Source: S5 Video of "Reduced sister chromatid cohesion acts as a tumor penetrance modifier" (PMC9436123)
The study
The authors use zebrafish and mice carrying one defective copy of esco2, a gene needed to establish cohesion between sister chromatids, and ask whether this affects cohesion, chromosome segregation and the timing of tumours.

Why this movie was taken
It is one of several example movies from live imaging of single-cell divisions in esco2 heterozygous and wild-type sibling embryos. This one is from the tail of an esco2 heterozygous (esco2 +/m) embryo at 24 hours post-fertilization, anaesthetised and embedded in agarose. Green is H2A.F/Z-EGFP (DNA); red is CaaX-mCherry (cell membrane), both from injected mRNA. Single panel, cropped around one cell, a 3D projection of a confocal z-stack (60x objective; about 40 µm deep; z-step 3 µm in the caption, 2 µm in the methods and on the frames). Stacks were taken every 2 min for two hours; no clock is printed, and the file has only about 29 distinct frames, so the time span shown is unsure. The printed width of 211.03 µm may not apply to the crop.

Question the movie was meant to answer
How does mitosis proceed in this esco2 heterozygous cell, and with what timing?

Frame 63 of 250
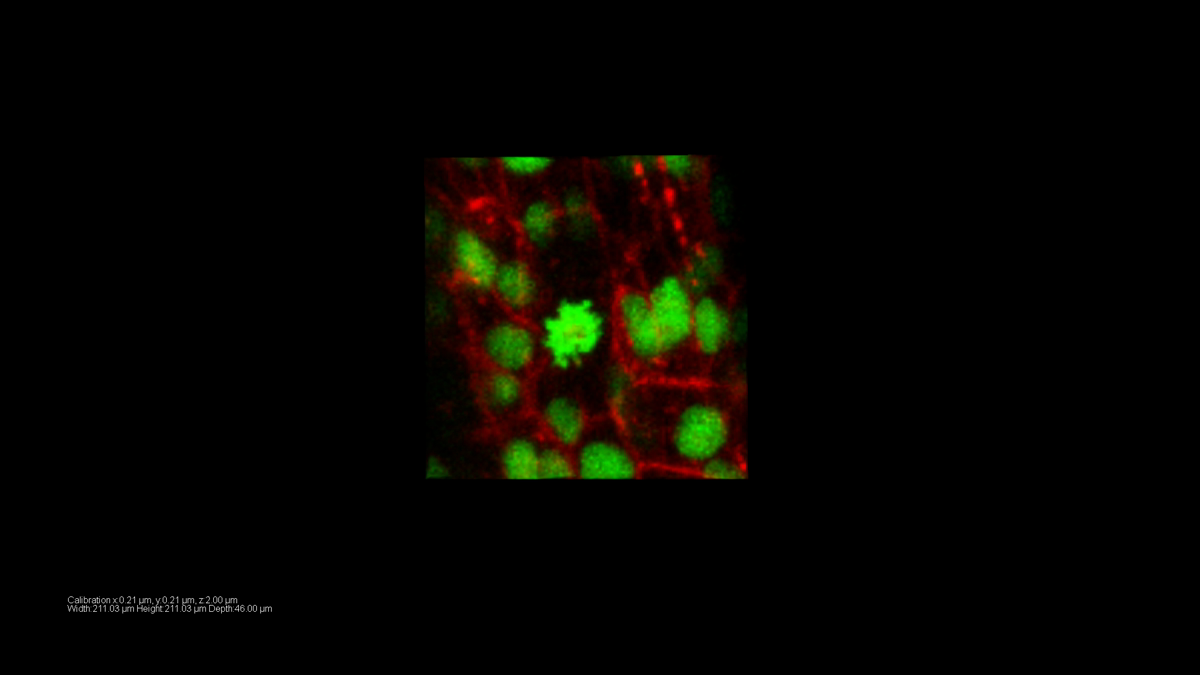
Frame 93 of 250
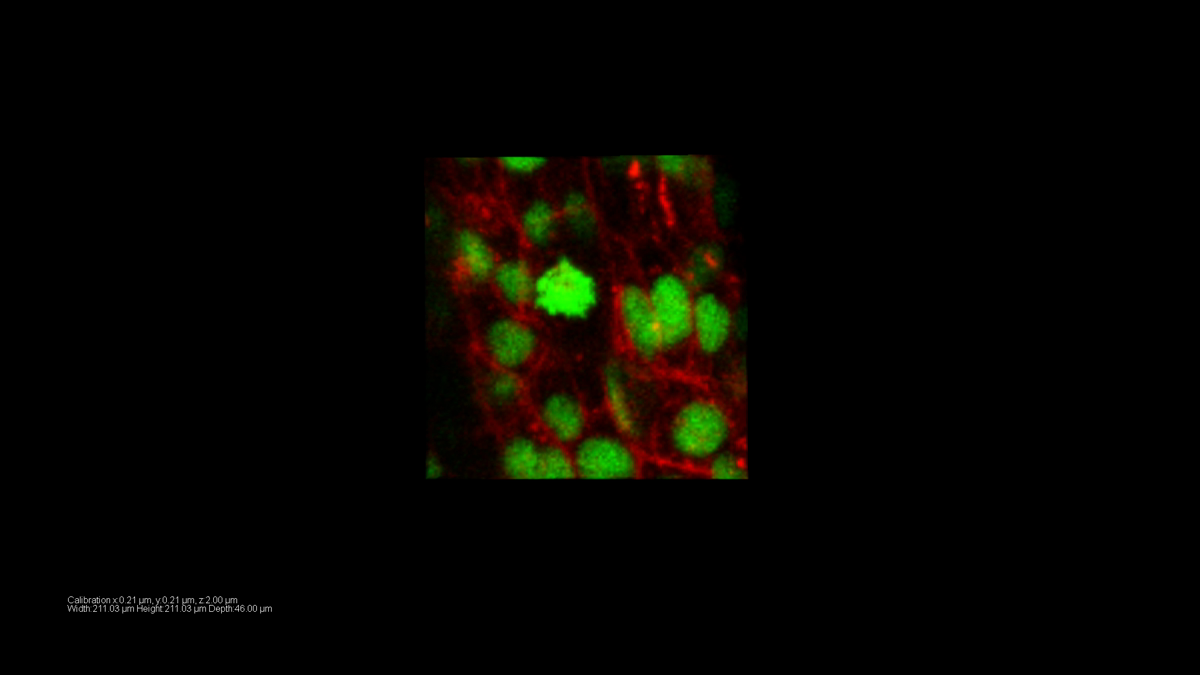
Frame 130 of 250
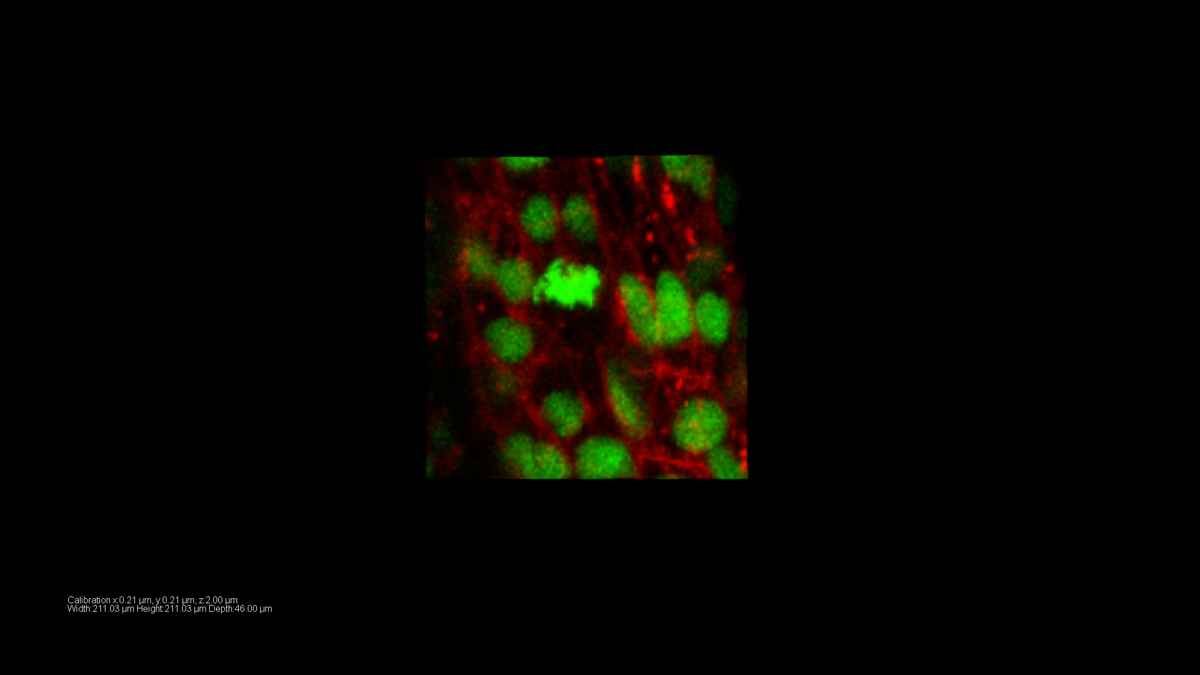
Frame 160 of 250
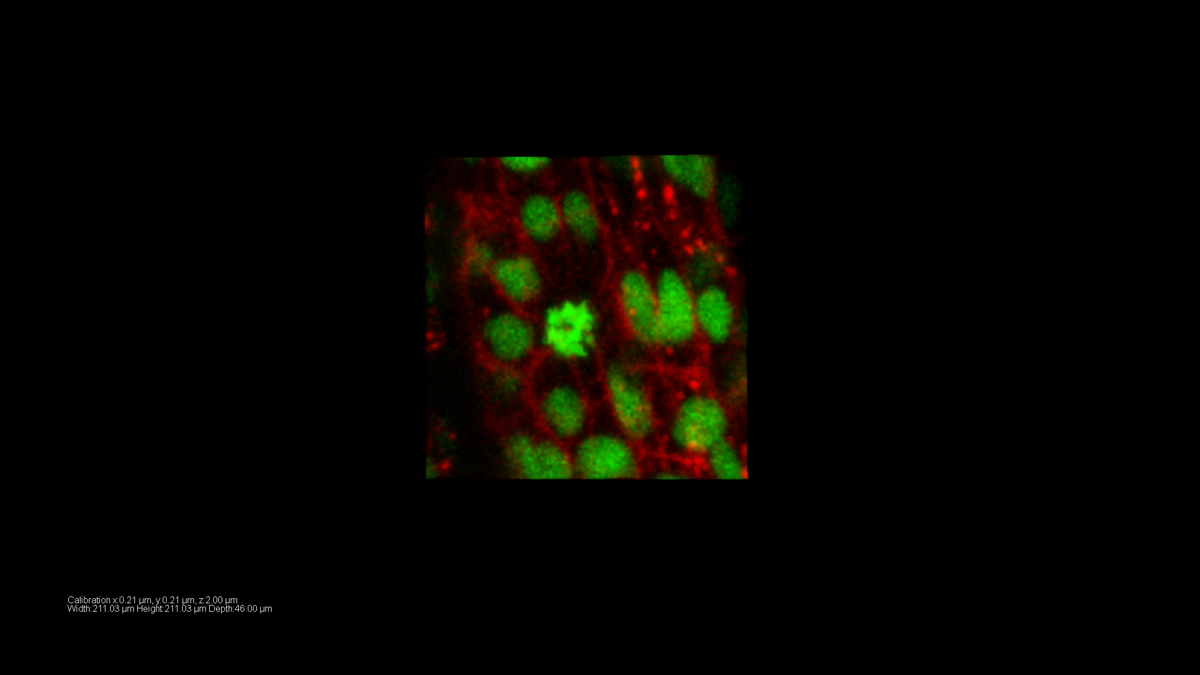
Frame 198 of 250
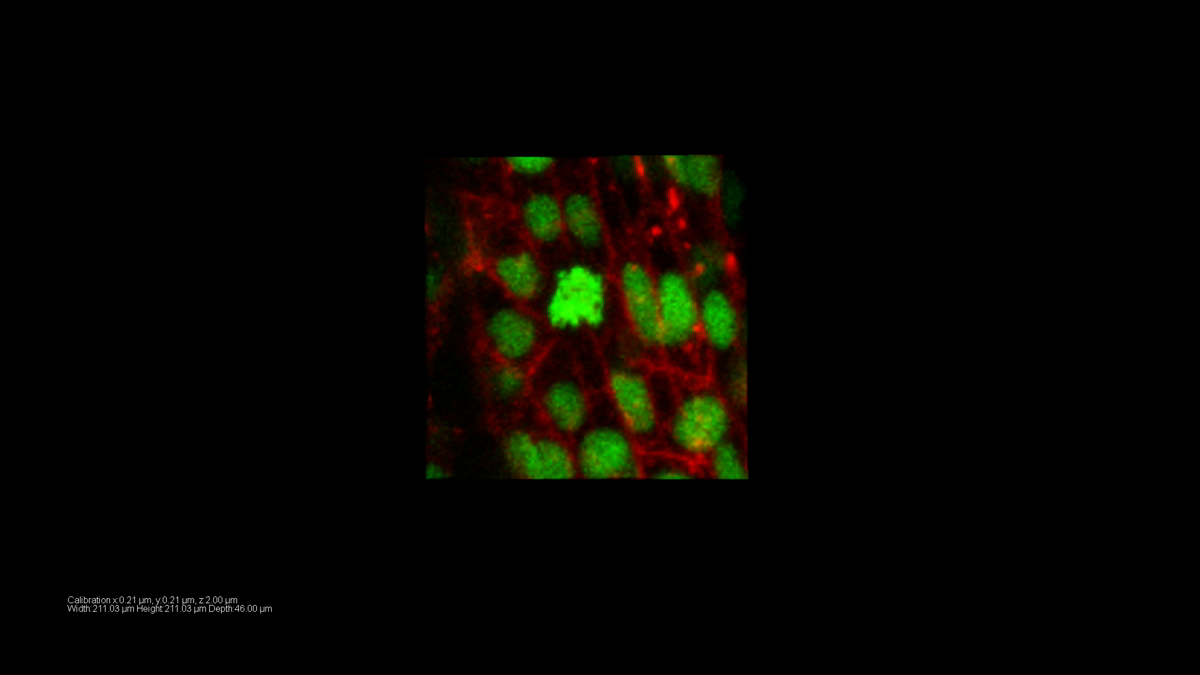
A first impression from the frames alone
The chromosomes shuttle between two preferred positions along one axis, and their visible form changes with position. Seen: by eye, the group sits near the cell middle through frame 78. It moves toward the paired nuclei by frames 85-93 and stays until about 130-142, is back in the middle at 156-191, displaced again to nearly the same place at 198-212, and back by 219-248. The reference nuclei barely move. Middle stays often show a ring or rosette with a dim centre (63, 160, 233). Displaced stays mostly show a filled mass, band or sheet (93, 130, 198, 212). The second displaced stay looks shorter than the first. Earlier notes treated these as separate shifts. Inference: the whole spindle may switch between two cortical or geometric resting states, turning as it goes, perhaps through a cortical pulling imbalance. Only about two cycles are seen, so a true oscillation is not shown.

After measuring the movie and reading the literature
Stuck cell's chromosomes shift along its long axis
In one fish cell that enters division but is not seen to finish, the whole chromosome mass moves most of a nucleus-width up the cell and back twice while its neighbours stay nearly still; what drives it is untested.

This rests on one cell, and the tests that would name its cause (pole labels, 3D stacks, a wild-type cell held in mitosis) could not be run. The first reader proposed that chromosomes switch between two resting places and change form with place. The movement is real; the switching rule came out unsupported.

The file contains 27 distinct images. After correction for slow drift using seven neighbouring nuclei, the chromosome mass rises by about 40 pixels (0.8 of a nuclear diameter), stays five images, returns, rises again for two images, and returns, ending lower than before. Steps reach 33 pixels; from k7 no neighbour steps more than 7. Sideways spread is six times smaller, so the path follows the cell's long axis. Dividing cells in four tracked movies (S1, S2, S3, S6) ranged 0.3-0.8 nuclear diameters, with no repeated long excursion and return. The upper end comes close to the lowest values for this cell, and brief, completed mitoses cannot say whether shuttling belongs to the genotype or to delay.

One broad spread of positions was favoured over two clusters, bounded walks did as well, and five measures of form did not follow position. With 23 linked points these are weak tests, but they give the claim no support.

The red channel adds a clue. Membrane label gathers in the rosette's centre early on, and in four of four images at k11-14 lies on the upper face of the mass, chromosome arms fanning away, with no matching cluster opposite. The tissue spot is dark beforehand and dims again afterwards, and red does not follow green, so fixed membrane and bleed-through are unlikely. Vesicles gathering at a pole would explain it (inference), and a single pole is one possibility. Against that: the second displaced stay shows almost no asymmetry, later images are ambiguous, the label is not a pole marker, and dividing control cells did not clearly show paired clusters, so absence of a partner is uncalibrated. I give it about one in four to five. A bipolar spindle that turns and oscillates is as good or better.

The paper reports this cell as staying in prometaphase without dividing; neither the passages read nor Fig 4 describes its motion. Twenty-seven images at two minutes would span 52 minutes, not two hours, unless images were omitted.

Nearest known is the same laboratory's report of whole-chromatin rotation during long delays in esco2 homozygotes; frog epithelial spindles oscillate, and arrested human cells rotate their spindles. What remains new is one heterozygous example of back-and-forth movement: a new case of a known kind.

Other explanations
A and B are sub-forms of the best explanation, not additions to it. 
A. Bipolar spindle turning between end-on and side-on as it oscillates. For: bands at k14 and k18, rings at k17 and k24, a central cluster at k4-8 as expected end-on, known spindle rotation. Against: one-sided red at k10-14. About 45%. 
B. Monopolar or lopsided spindle with a wandering aster. For: one cluster on one face with arms fanning away in k11-14. Against: not repeated at k21-22; position flips or is ambiguous from k15; CaaX is not a pole marker; paired clusters were not clearly resolved by eye in S1-S3, so the missing partner is uncalibrated, and the mirror measure was not run on controls; projection hides depth. About 25%. 
C. Cohesion loss with rotation, as in esco2 homozygotes, as the trigger. For: same gene, delay, turning. Against: the mass stays compact. About 20%; compatible with A or B. 
D. Drift, tissue deformation or projection tilt. Against: neighbour steps 7 px or less. Under 5%. 
E. Cell shape change pushing the mass. Boundaries creep without matching reversals in the kymograph. About 10%. 
F. Light damage or a sick cell as the cause of the delay: cannot be excluded; untested.

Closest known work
Nearest: PMC4527282 (passages opened): same lab, labels and stage, esco2 homozygotes; after scattering 'the entire chromatin material proceeds to rotate within the cell for a prolonged period', mean division time 80 min. Same: whole-mass movement in a long delay. Different: homozygous, scattered, rotation. PMC5839792 (passages opened), citing Larson and Bement 2017 (not obtainable): frog epithelial spindles turn to the long axis, then oscillate to and from the cortex before anaphase. Same: to-and-fro spindle movement; different: bipolar, then divides. PMC3149067 (passages opened): arrested HeLa cells scatter chromosomes and spindles rotate. PMC5474744 (abstract only): delay fragments centrosomes. Left as new: translation back and forth in one compact, non-dividing heterozygous cell. The searches returned no such report; they covered titles and abstracts only.

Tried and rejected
Two-position clustering: not supported (BIC -2.9; p 0.51 and 0.23). Five shape measures against position: none differed, low power. Red asymmetry against position: r=-0.79, exceeding 22 of 22 circular shifts, but carried by the first displaced stay; k21-22 give +1 and +8. Asymmetry against next step: r=0.11. Bleed-through and fixed membrane as the red source: rejected. Control tracking of S1 and S2 in a check jumped to fragments and was replaced in a check. The crop in a check missed the cell. Not run: mirror-point measure on control movies, and 3D tests (no raw stacks).

